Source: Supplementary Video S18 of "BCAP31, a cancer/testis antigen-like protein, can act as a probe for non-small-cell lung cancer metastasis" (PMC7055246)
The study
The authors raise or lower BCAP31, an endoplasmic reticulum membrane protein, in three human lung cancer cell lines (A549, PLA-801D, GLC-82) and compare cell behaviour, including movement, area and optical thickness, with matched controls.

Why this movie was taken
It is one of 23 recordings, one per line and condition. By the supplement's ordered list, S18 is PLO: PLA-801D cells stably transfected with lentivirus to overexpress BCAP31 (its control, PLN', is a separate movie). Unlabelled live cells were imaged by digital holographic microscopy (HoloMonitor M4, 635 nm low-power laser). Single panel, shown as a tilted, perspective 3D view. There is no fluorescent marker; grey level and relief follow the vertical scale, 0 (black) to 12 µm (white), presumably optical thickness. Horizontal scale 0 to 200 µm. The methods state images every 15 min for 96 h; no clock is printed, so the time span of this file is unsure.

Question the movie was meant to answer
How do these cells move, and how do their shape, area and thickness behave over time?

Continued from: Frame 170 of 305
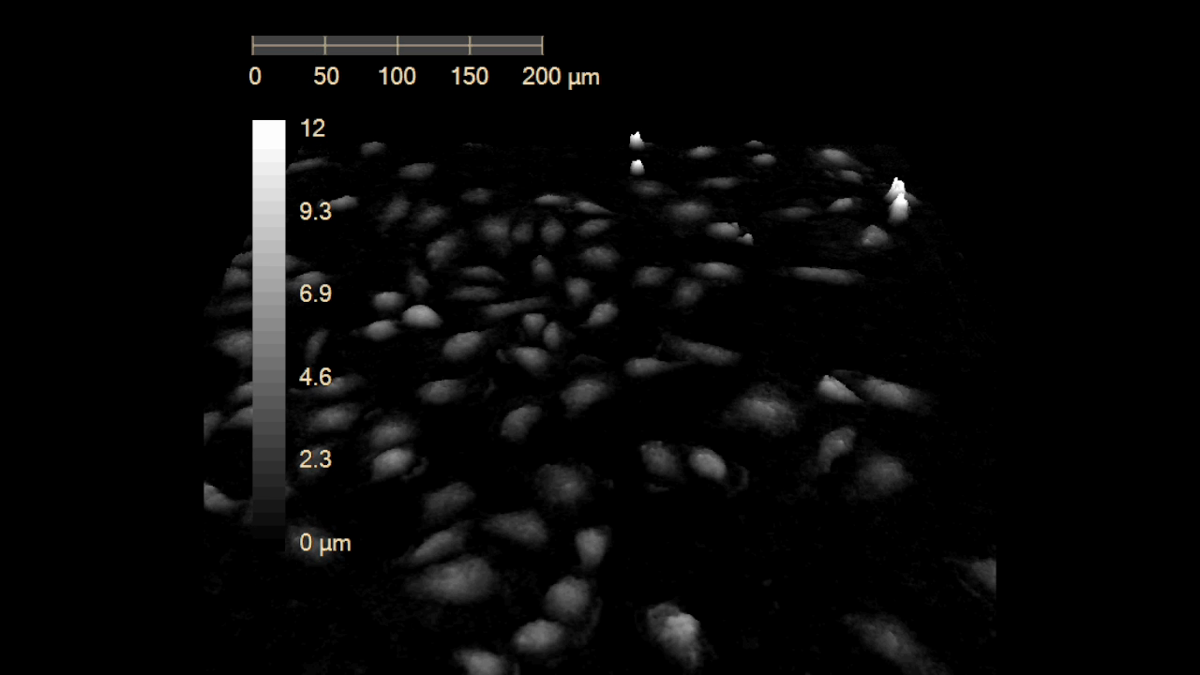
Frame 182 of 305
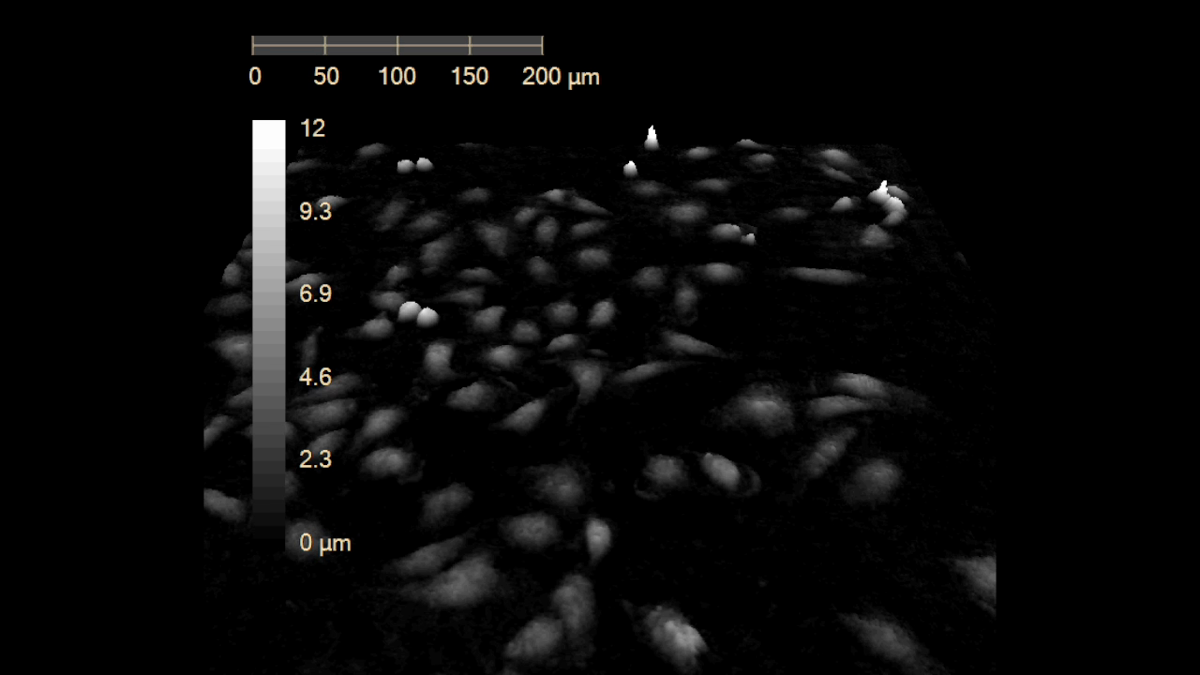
Two more cells complete mitosis, and each passes from rounding to cleavage within two recorded steps. The compact cell at the band's left edge tightens into a thick sphere, and by the next step it is two touching spheres. A low oval cell in the most distant row does the same from a flat start. Both pairs of daughters are still tall, so cortical tension has probably not yet relaxed.

The small, very thick pair in that row behaves differently. It stays narrow and tall, one body now sharply peaked and close to the field edge, with no respreading, so detachment or dying gains ground.

In front of the band, an oval cell rounds moderately, then draws out into a triangle with thin processes. It probably contracted, then protruded in several directions without settled polarity. The dome at the right is now fully low and elongated, confirming a passing contraction. The crawling pair keeps its curved margins, widening around one cell, with little net advance. The foreground cell remains thick and rough.

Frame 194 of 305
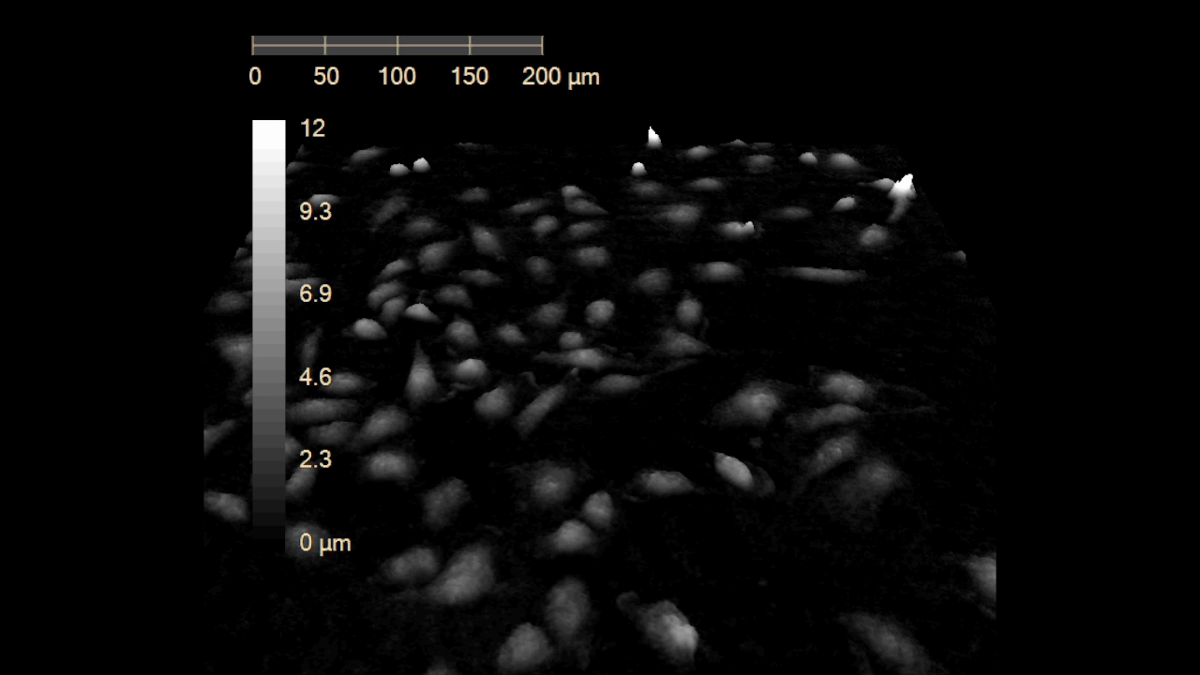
Most of this interval is contraction and repolarisation, and no new cleavage is clear. The daughters at the band's left edge are still tall and touching at the first recorded step but have lost that form by the second. One is now a peak on a broader, thin skirt, as expected when adhesions re-form before cortical tension has fully relaxed; its sister is hard to tell from a neighbouring dome.

In front of the band, the triangular cell withdraws its forward process and lengthens into a spindle, so competing protrusions have probably given way to a single axis. A neighbour draws up into a dome, unsplit.

Nearer the front, an oval cell contracts and shifts against a teardrop-shaped cell that has lost its tail. They now resemble sisters but came together by crawling, so a touching pair alone does not prove division.

One of the crawling pair loses most of its curved margin and elongates. The narrow, tall distant bodies still do not respread, and the thick cluster at the far right compacts into a taller mass, perhaps cells piling up or detaching.

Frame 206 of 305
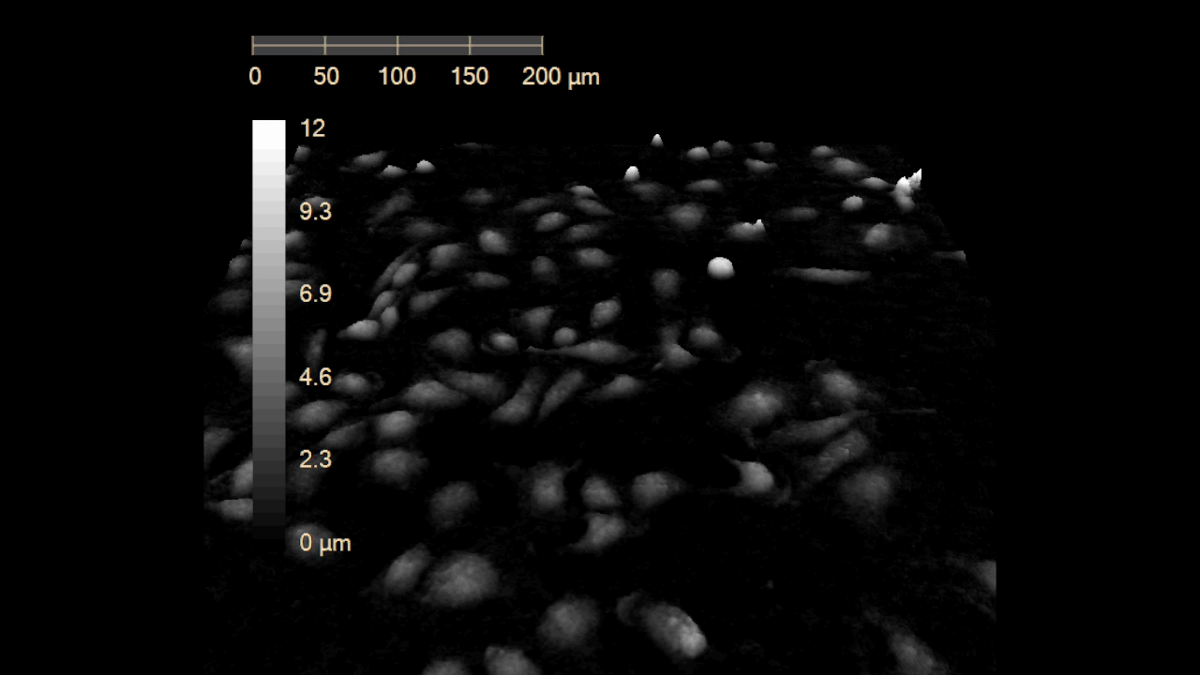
One cell is probably entering mitosis, while most others lengthen, spread and rearrange. The oval cell beyond the band's right edge first compacts, then becomes a very thick, smooth sphere. That fits adhesion loss under rising cortical tension, but it has not split.

In front of the band, the dome flattens into an elongated cell, so its rounding was probably a passing contraction. Its tall, pointed neighbour sinks and lengthens too. Nearby, another cell pushes a broad, fan-shaped process toward the band, then settles as a spindle beside its neighbour. The daughters at the band's left edge lose their peaks, and cells there now form a curved file of slender bodies, perhaps aligned by crowding.

The thicker of the crawling pair moves away from its partner toward its curved sheet, and a pointed tail draws out on the opposite side, as expected when rear adhesions release late. In the most distant row, one narrow body shrinks sharply without spreading, but it already stands on the field edge, so leaving view is as likely as detachment or death. The foreground cell remains thick.

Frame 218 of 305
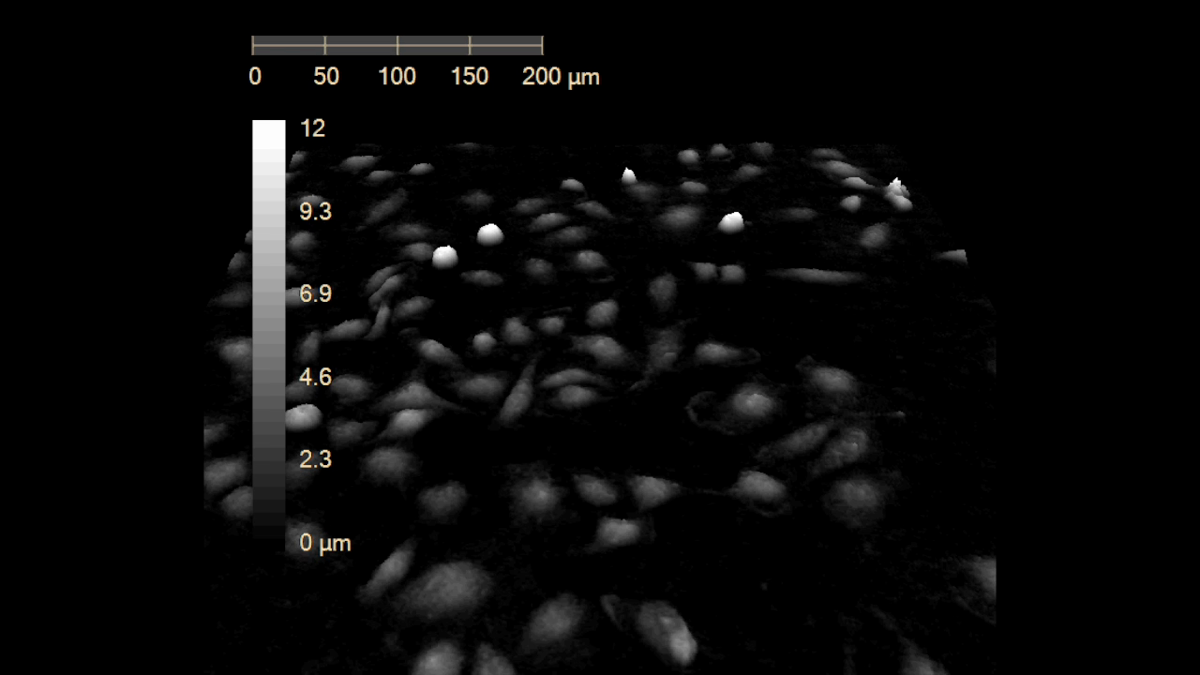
Mitosis surges here: one division finishes and several cells round up close together in time. The very thick sphere beyond the band's right edge cleaves early into two touching bodies, which thin and sit apart by the end, confirming mitosis and an early loss of cortical tension. In the back of the band, an oval cell tightens quickly into a smooth sphere and stays that way; its neighbour first becomes thicker and angular, then rounds. A peaked cell beyond the new daughters also gathers into a sphere. All three remain unsplit, so mitotic entry is probable but unproven.

Elsewhere, the long spindle withdraws its tail into an oval body, probably through myosin contraction, and the curved file shortens and loosens, so its alignment was temporary. A spread cell at the right extends a thin, curved margin, while the crawling cell loses one sheet and gains a fine strand toward its neighbour. The shrinking distant body vanishes, consistent with detachment or leaving the field.

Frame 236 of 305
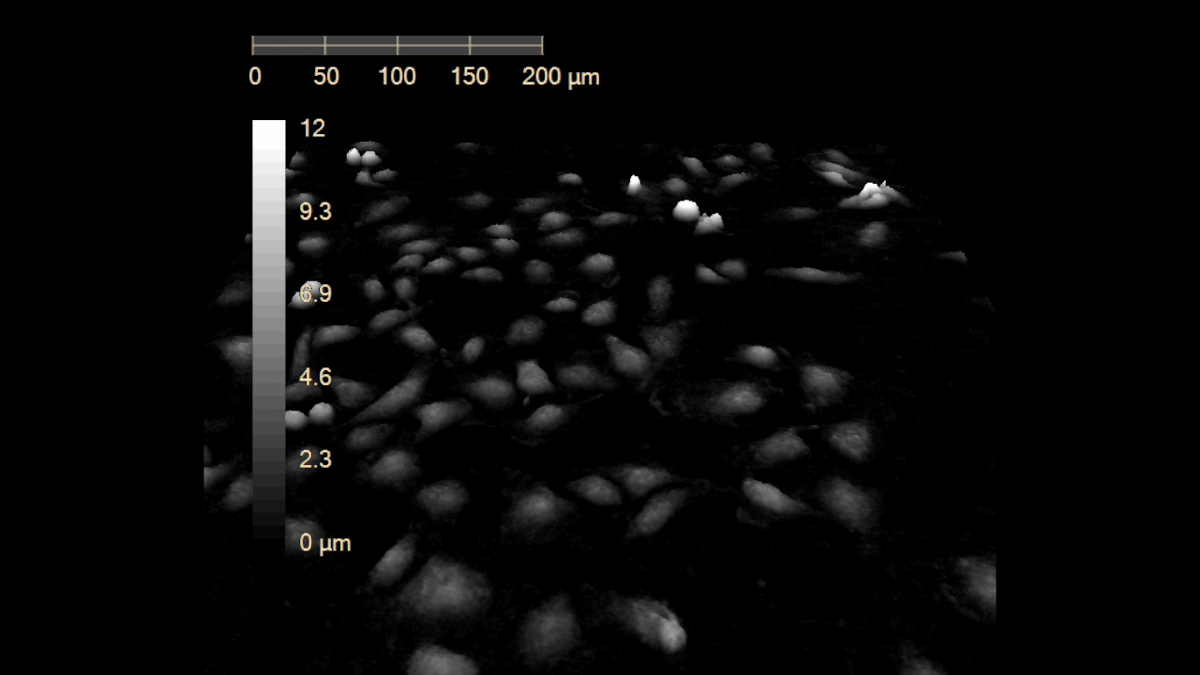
The cluster of rounded cells now divides nearly together, confirming all three suspected mitoses. Each sphere cleaves abruptly into two tall bodies, but recovery is staggered. In the back of the band, one pair flattens first and its neighbour later, while the pair beyond the band stays tall beside a newly rounded, unsplit cell. Re-adhesion and loss of cortical tension therefore probably vary more in timing than cleavage does here. A thick cell at the left also splits and its daughters separate, and a flat site in the most distant row yields a sphere, then two bodies.

In front of the band, a spindle cell shows a full crawling step: its bulk shifts into the process facing the band, leaving a long, thin tail, which then retracts, leaving only a small remnant. Myosin contraction and rear-adhesion release probably drive this.

The crawling cell flattens and its curved sheet fades. The narrow distant body and the rough foreground cell still do not respread.

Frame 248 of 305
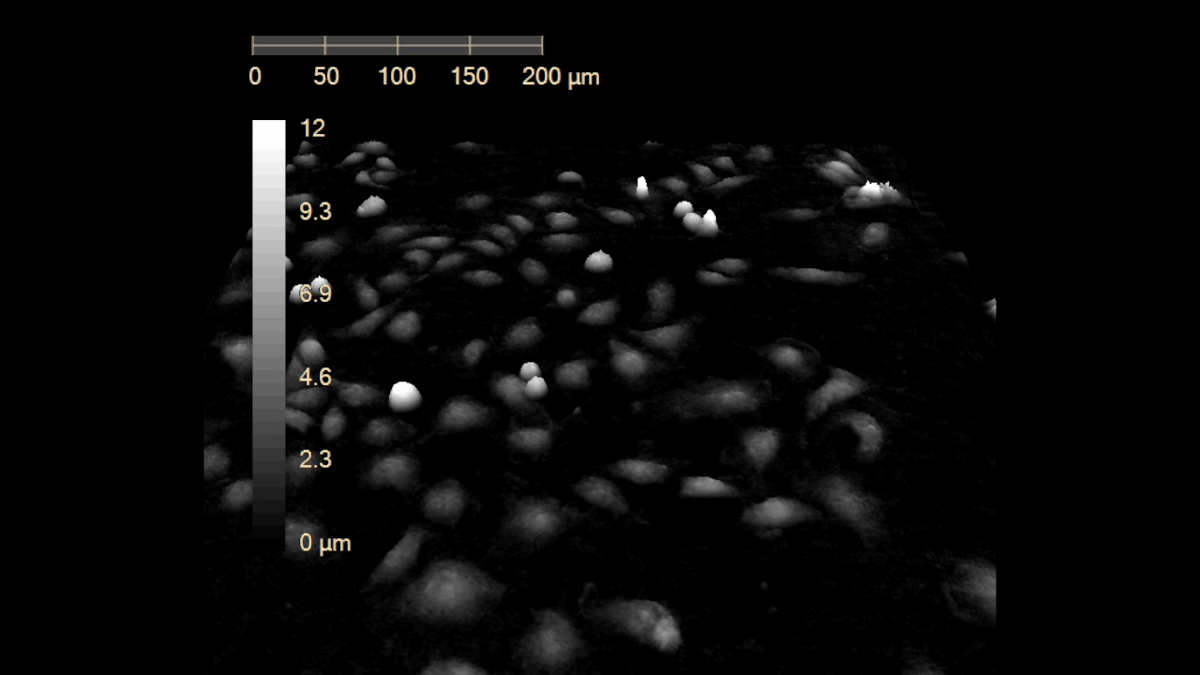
Another wave of mitosis starts while the previous one respreads. In front of the band, the cell that had just retracted its tail rounds into a thick sphere, then cleaves into two touching bodies. I called that retraction the end of a crawling step, but it may equally have been early mitotic rounding. A long spindle to its left pulls in quickly to a very thick, smooth sphere and stays unsplit, probably held by cortical tension in mitosis. A cell in the back of the band and another near the most distant row also thicken, still unsplit.

The rounded cell beyond the band divides, confirming mitosis. The left-hand daughters flatten early; those in the most distant row stay tall longer, then drop into the low layer.

At the right, one cell bends into a crescent and its neighbour gains a thin curved margin, suggesting renewed lamellipodia. The rough foreground cell shows a broader thin margin and a fine process, so it probably still protrudes and is less likely to be dying. The narrow distant body remains tall.

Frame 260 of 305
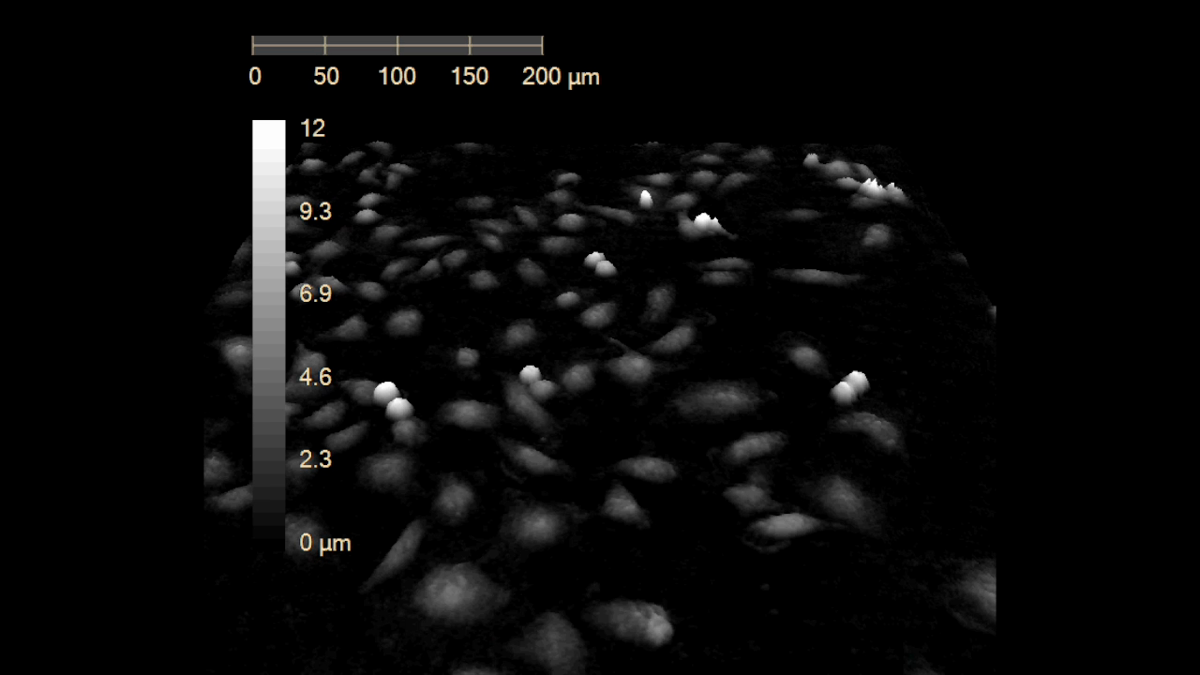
The mitotic wave moves through cleavage, and all three cells left rounded and unsplit prove mitotic. The sphere left of the central pair cleaves first. The one near the most distant row tightens from a peaked dome into a smooth sphere before giving two bodies, already losing thickness, and the band cell splits at the same recorded step. At the right, a spread cell beside the crescent rounds up abruptly, broadens, then becomes two touching spheres, showing how quickly a flat cell can release its adhesions and divide.

Respreading is again uneven: one central daughter sinks while its sister stays tall, probably because re-adhesion and loss of cortical tension differ between them. A tall pair at the far left holds its shape, then flattens.

Among interphase cells, the crescent broadens and a neighbour withdraws its curved margin, becoming compact. The rough foreground cell loses its fine process but neither shrinks nor fragments, so its fate stays open. The far-right cluster extends into a jagged row, possibly piled or loosely attached cells.

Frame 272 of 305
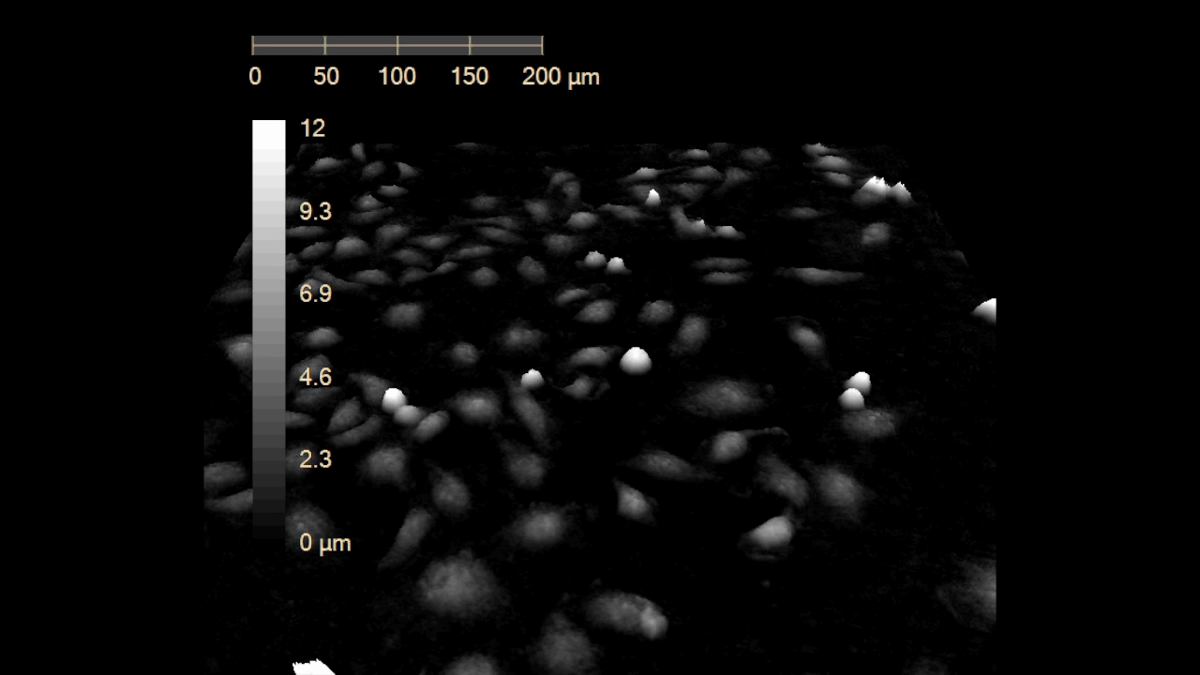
A new cell is probably entering mitosis while the previous wave's daughters recover at different rates. Behind the large, flat central cell, a spread cell withdraws its long process, gathers into a dome with a small peak where a remnant remains, then becomes a very thick, smooth sphere. That order fits adhesion release followed by rising cortical tension, but it has not split.

The distant daughters lower first and draw apart, and the band pair separates onto broader bases. In the left-hand pair and in the central pair, one sister is low while the other stays tall, whereas the right-hand pair, among the last to divide, remains tall and touching.

In front of the flat central cell, an oval cell rounds and shifts slightly, leaving a long, thin process, probably a tail still held by adhesions. Nearer the front, an elongated cell contracts into a thick body, then becomes wedge-shaped with a thin curved margin, so contraction and protrusion coexist. The rough foreground cell is little changed.

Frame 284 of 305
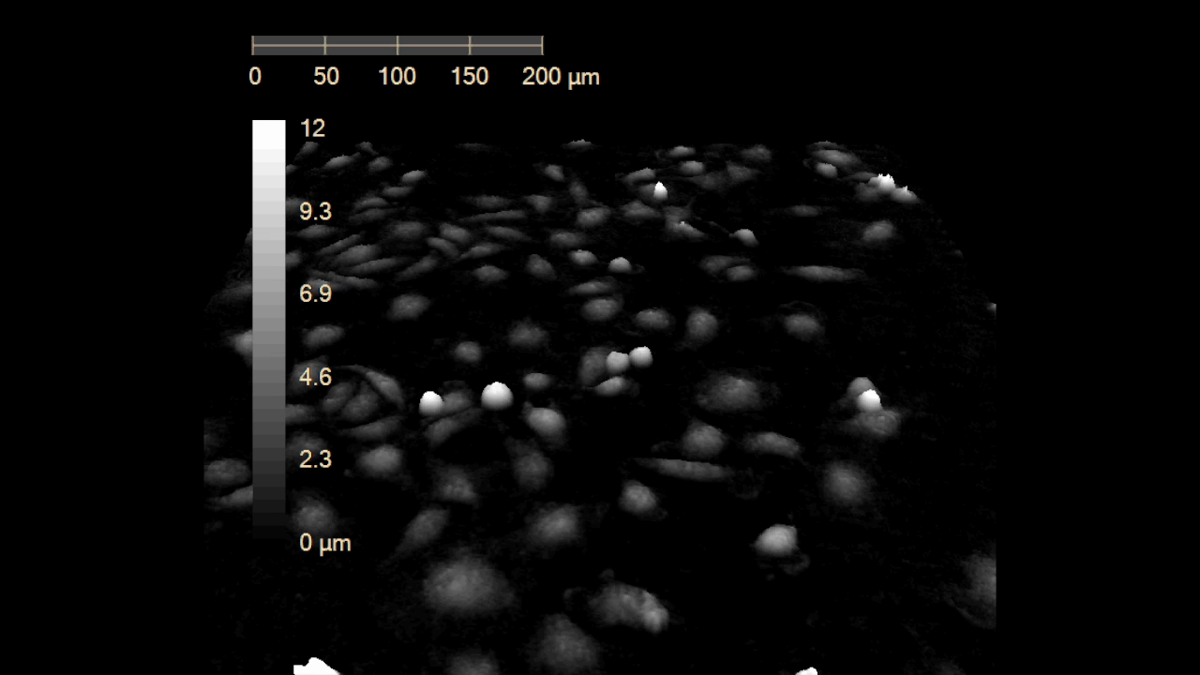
Mitosis passes from one cell to the next here, with recovery again lagging behind cleavage. The sphere behind the large, flat central cell quickly splits into two touching bodies, confirming mitosis; both stay tall but are starting to thin. A spread cell to its left then gathers into a broad, flat-topped dome and tightens into a very thick sphere, probably as it releases adhesions and builds cortical tension, though it has not split.

Among older daughters, the lagging central sister flattens to an oval and the band pair loses its peaks and draws apart. One left-hand sister is still a tall sphere, and the right-hand pair now recovers unequally.

The cell in front of the flat central cell loses its long process early and ends up farther from it, supporting a trailing tail released from its adhesions. Nearer the front, the wedge-shaped cell rounds beside a shrinking thin margin, so contraction now outweighs protrusion; mitotic entry is possible. The rough foreground cell looks more uneven, with a ragged margin, leaving its fate open.

